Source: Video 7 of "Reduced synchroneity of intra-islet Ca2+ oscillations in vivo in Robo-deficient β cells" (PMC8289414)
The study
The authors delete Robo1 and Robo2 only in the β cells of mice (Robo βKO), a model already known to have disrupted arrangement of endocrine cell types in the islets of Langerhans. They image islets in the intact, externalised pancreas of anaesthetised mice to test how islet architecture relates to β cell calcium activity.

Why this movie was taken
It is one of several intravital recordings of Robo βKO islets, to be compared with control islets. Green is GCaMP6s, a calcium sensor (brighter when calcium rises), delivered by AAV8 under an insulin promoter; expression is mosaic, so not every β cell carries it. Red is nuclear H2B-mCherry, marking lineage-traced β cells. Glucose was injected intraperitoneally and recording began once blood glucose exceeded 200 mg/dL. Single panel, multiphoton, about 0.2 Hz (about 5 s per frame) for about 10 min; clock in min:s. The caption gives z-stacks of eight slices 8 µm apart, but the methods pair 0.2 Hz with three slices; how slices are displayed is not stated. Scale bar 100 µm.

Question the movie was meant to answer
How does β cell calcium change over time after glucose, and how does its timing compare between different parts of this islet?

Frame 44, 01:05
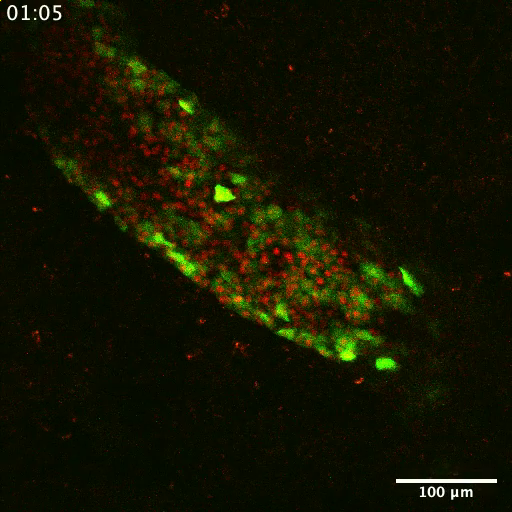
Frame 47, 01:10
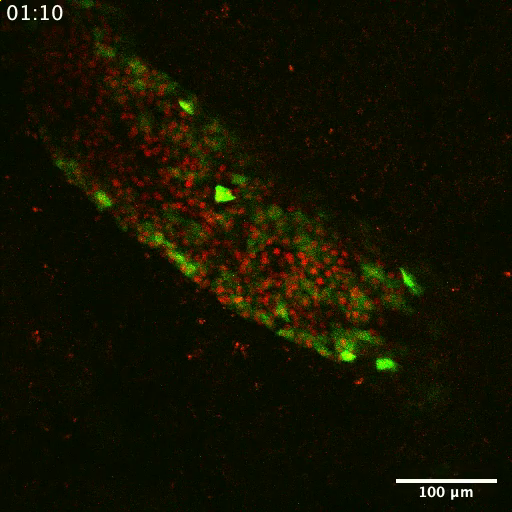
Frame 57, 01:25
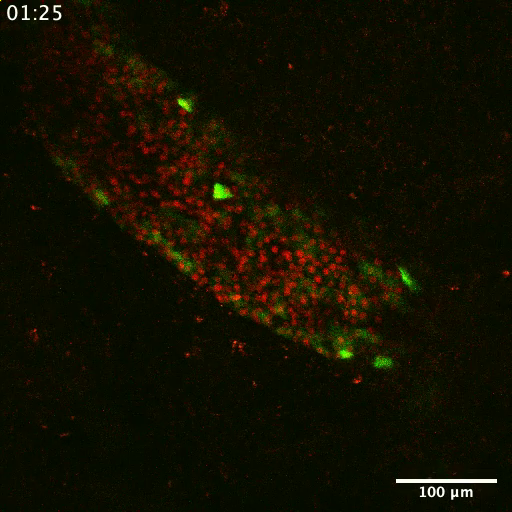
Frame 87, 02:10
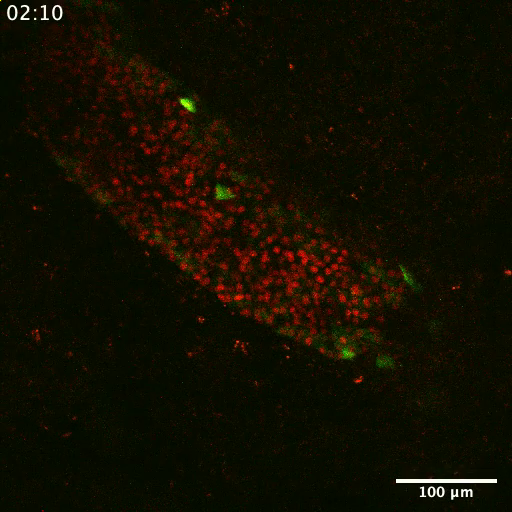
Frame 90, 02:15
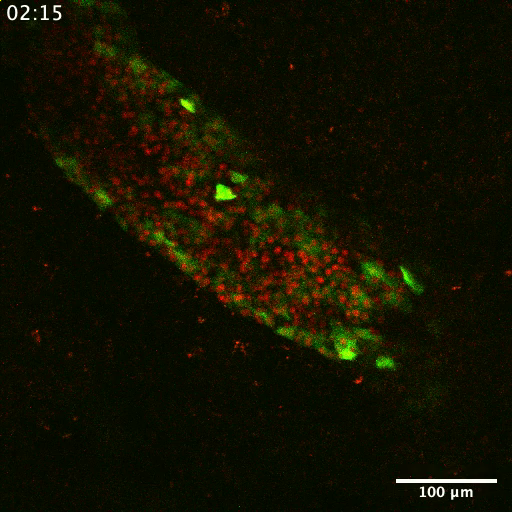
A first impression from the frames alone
The region that first leaves the active phase changes from cycle to cycle. The first fall starts slightly toward the open end, the second in the middle with the open end trailing, and the third at the open end with the tip about 5-10 s later. The same cells therefore lead one exit and trail another. Inference: termination is not set by a fixed pacemaker; local metabolic or K-ATP state probably decides who repolarises first. Shifting wave origins are known in isolated mouse islets, but seeing this in vivo in a Robo-deficient islet is worth testing. The third direction is secure, the first two less so.

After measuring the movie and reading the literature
Where an islet switches off can change
In three islets filmed in living mice, the part that leaves a slow calcium pulse first was not always the same, although some of the order did repeat in two of them.

What sets the end of each calcium pulse was not measured here: the movies carry no metabolic or voltage signal. What can be seen is where the fall begins.

Beta cells in this islet leave a long high-calcium phase three times. In fall 2 the middle goes first and the open end follows about 4 s later. In fall 3 the open end goes first and the tip about 6.5 s later. Fall 1 is nearly simultaneous, with the open end perhaps 0.5-1 s ahead. So the first reader is right that the leading region moves, but the secure reversal is one: open end against middle, fall 2 against fall 3. In 2 of 3 falls the open end precedes the middle.

These lags are near or below the 5-s frame interval, so I tested the method. Zero-lag simulations give about 0.3 s and an inserted 3-s lag is recovered. Giving every region its own fixed decay shape and changing only the sampling phase does not reproduce the reversal, though it can shift tip times by 1-2 s in every fall. Slice timing is fixed in place and cannot reverse an order.

Two other movies have several common exits. Knockout Video 6 and control Video 1 each contain exits running in opposite end-to-end directions, so the effect is not specific to Robo loss. Against a wholly free exit, 6 of the 11 falls in the three islets have no significant end-to-end direction, and fall order partly repeats in Video 6 (mean correlation 0.39) and Video 1 (0.53); only Video 7 is near zero (0.07). Those two movies have 10-s frames, and the authors' own response figure shows phase groups are less well retained at that rate. A mixture of a fixed and a cycle-specific order fits best.

Rises repeat their order better than falls in all three islets: 0.47 against 0.07, 0.61 against 0.39, 0.77 against 0.53, each difference excluding zero. Slice timing or indicator kinetics may help rises repeat, and one of five rises in Video 6 has a direction the others lack. Steadier entry is therefore a lead only.

The source paper gives one phase lag per islet, and none of the figures I opened plots exits by cycle. The phenomenon is known in kind. In isolated islets the wave axis rotates between oscillations in 57% of 25 islets; in slices the end direction cannot be predicted from the start. What remains new is scoring exits separately in three islets in living mice. Whether local metabolism or K-ATP channels decide is untested.

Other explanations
(1) Sampling too coarse. The authors' response figure, panels by sampling interval, shows percent retainment of low- and high-phase cells near 0.85-0.9 at 5 s and about 0.7 at 10 s (read by eye). This weakens Videos 1 and 6 most. Against it as the whole cause: reliable cycle-specific maps (split-half 0.55-0.80) and nulls far smaller than the Video 7 effect. About 8% for Video 7, about 20% for Videos 1 and 6.
(2) Slice or raster timing. Fixed per location, so it cannot reverse order (inference); it could help make rise maps repeat. About 3% for the reversal.
(3) Fixed decay kinetics. Tested with the block-specific null; too small. Mean maps do not track amplitude or baseline fraction (|r| at most 0.13). About 4%.
(4) Drift or focus. Lateral under 2.5 px; red nuclear correlation falls from 0.94 to 0.89 across the movie, so a slight focus change is possible. About 5%.
(5) Stable exit site outside the field. Could feed fall 3, which starts at the cut-off end; does not explain fall 2, where that end is last. About 15% as contributor.
(6) Changing glucose, nerve or blood-flow input. Untested; about 20%.
(7) A fixed exit order plus noise. Supported by correlated fall maps in Videos 1 and 6; contradicted by significant reversals there. About 15% for those two islets.

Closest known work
Nearest: PMC11820133 (Jin et al., eLife 2025), passages opened. Light-sheet imaging of isolated mouse islets: cells that depolarise and repolarise first move between consecutive oscillations as the wave axis rotates; 57% of 25 islets show substantial change; glucokinase activation stabilises the axis. Same: the leading region moves between cycles. Differs: ex vivo, far better sampled, whole-wave phase or depolarisation only; no exit-only analysis in passages read. It calls depolarise-first cells the less stable group, which on its face runs against my rise result.
PMC3855743, passages opened: slice calcium and voltage waves; end direction not predictable from start direction. Same: exit decoupled from entry. Differs: 2-3 s oscillations, one oscillation per islet in that comparison.
PMC3554663, passages opened: deactivation on glucose removal in groups, no clear spatial pattern. PMC5743929, passages opened: dynamic excitable regions trigger waves. PMC8118513, opened: nothing on exit order in passages returned. PMC13124488, opened: review stating leader cells are partially stable over days in vivo. PMC11996457: search listing only.
Left as new: exit order scored separately, in the living pancreas, in three islets.

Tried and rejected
Loose mask on Video 6 included background (split-half 0.1-0.26) and was replaced. A plane wave fits only fall 3 (R2 0.73; falls 1 and 2 0.02-0.03). Small-block bootstrap was replaced by 48-px superblocks, which widened the intervals and left tip-minus-open in fall 2 non-significant. My earlier wording that exit order is 'set anew each cycle' was dropped, because fall maps correlate in Videos 1 and 6. A Robo-specific reading was rejected: the control islet also reverses. The knockout Video 7 has the least repeatable exits and the control the most, but n is 3 and frame rates differ. Residual fall 2 and 3 maps after removing the axis trend correlate at 0.33, another sign of some fixed component.

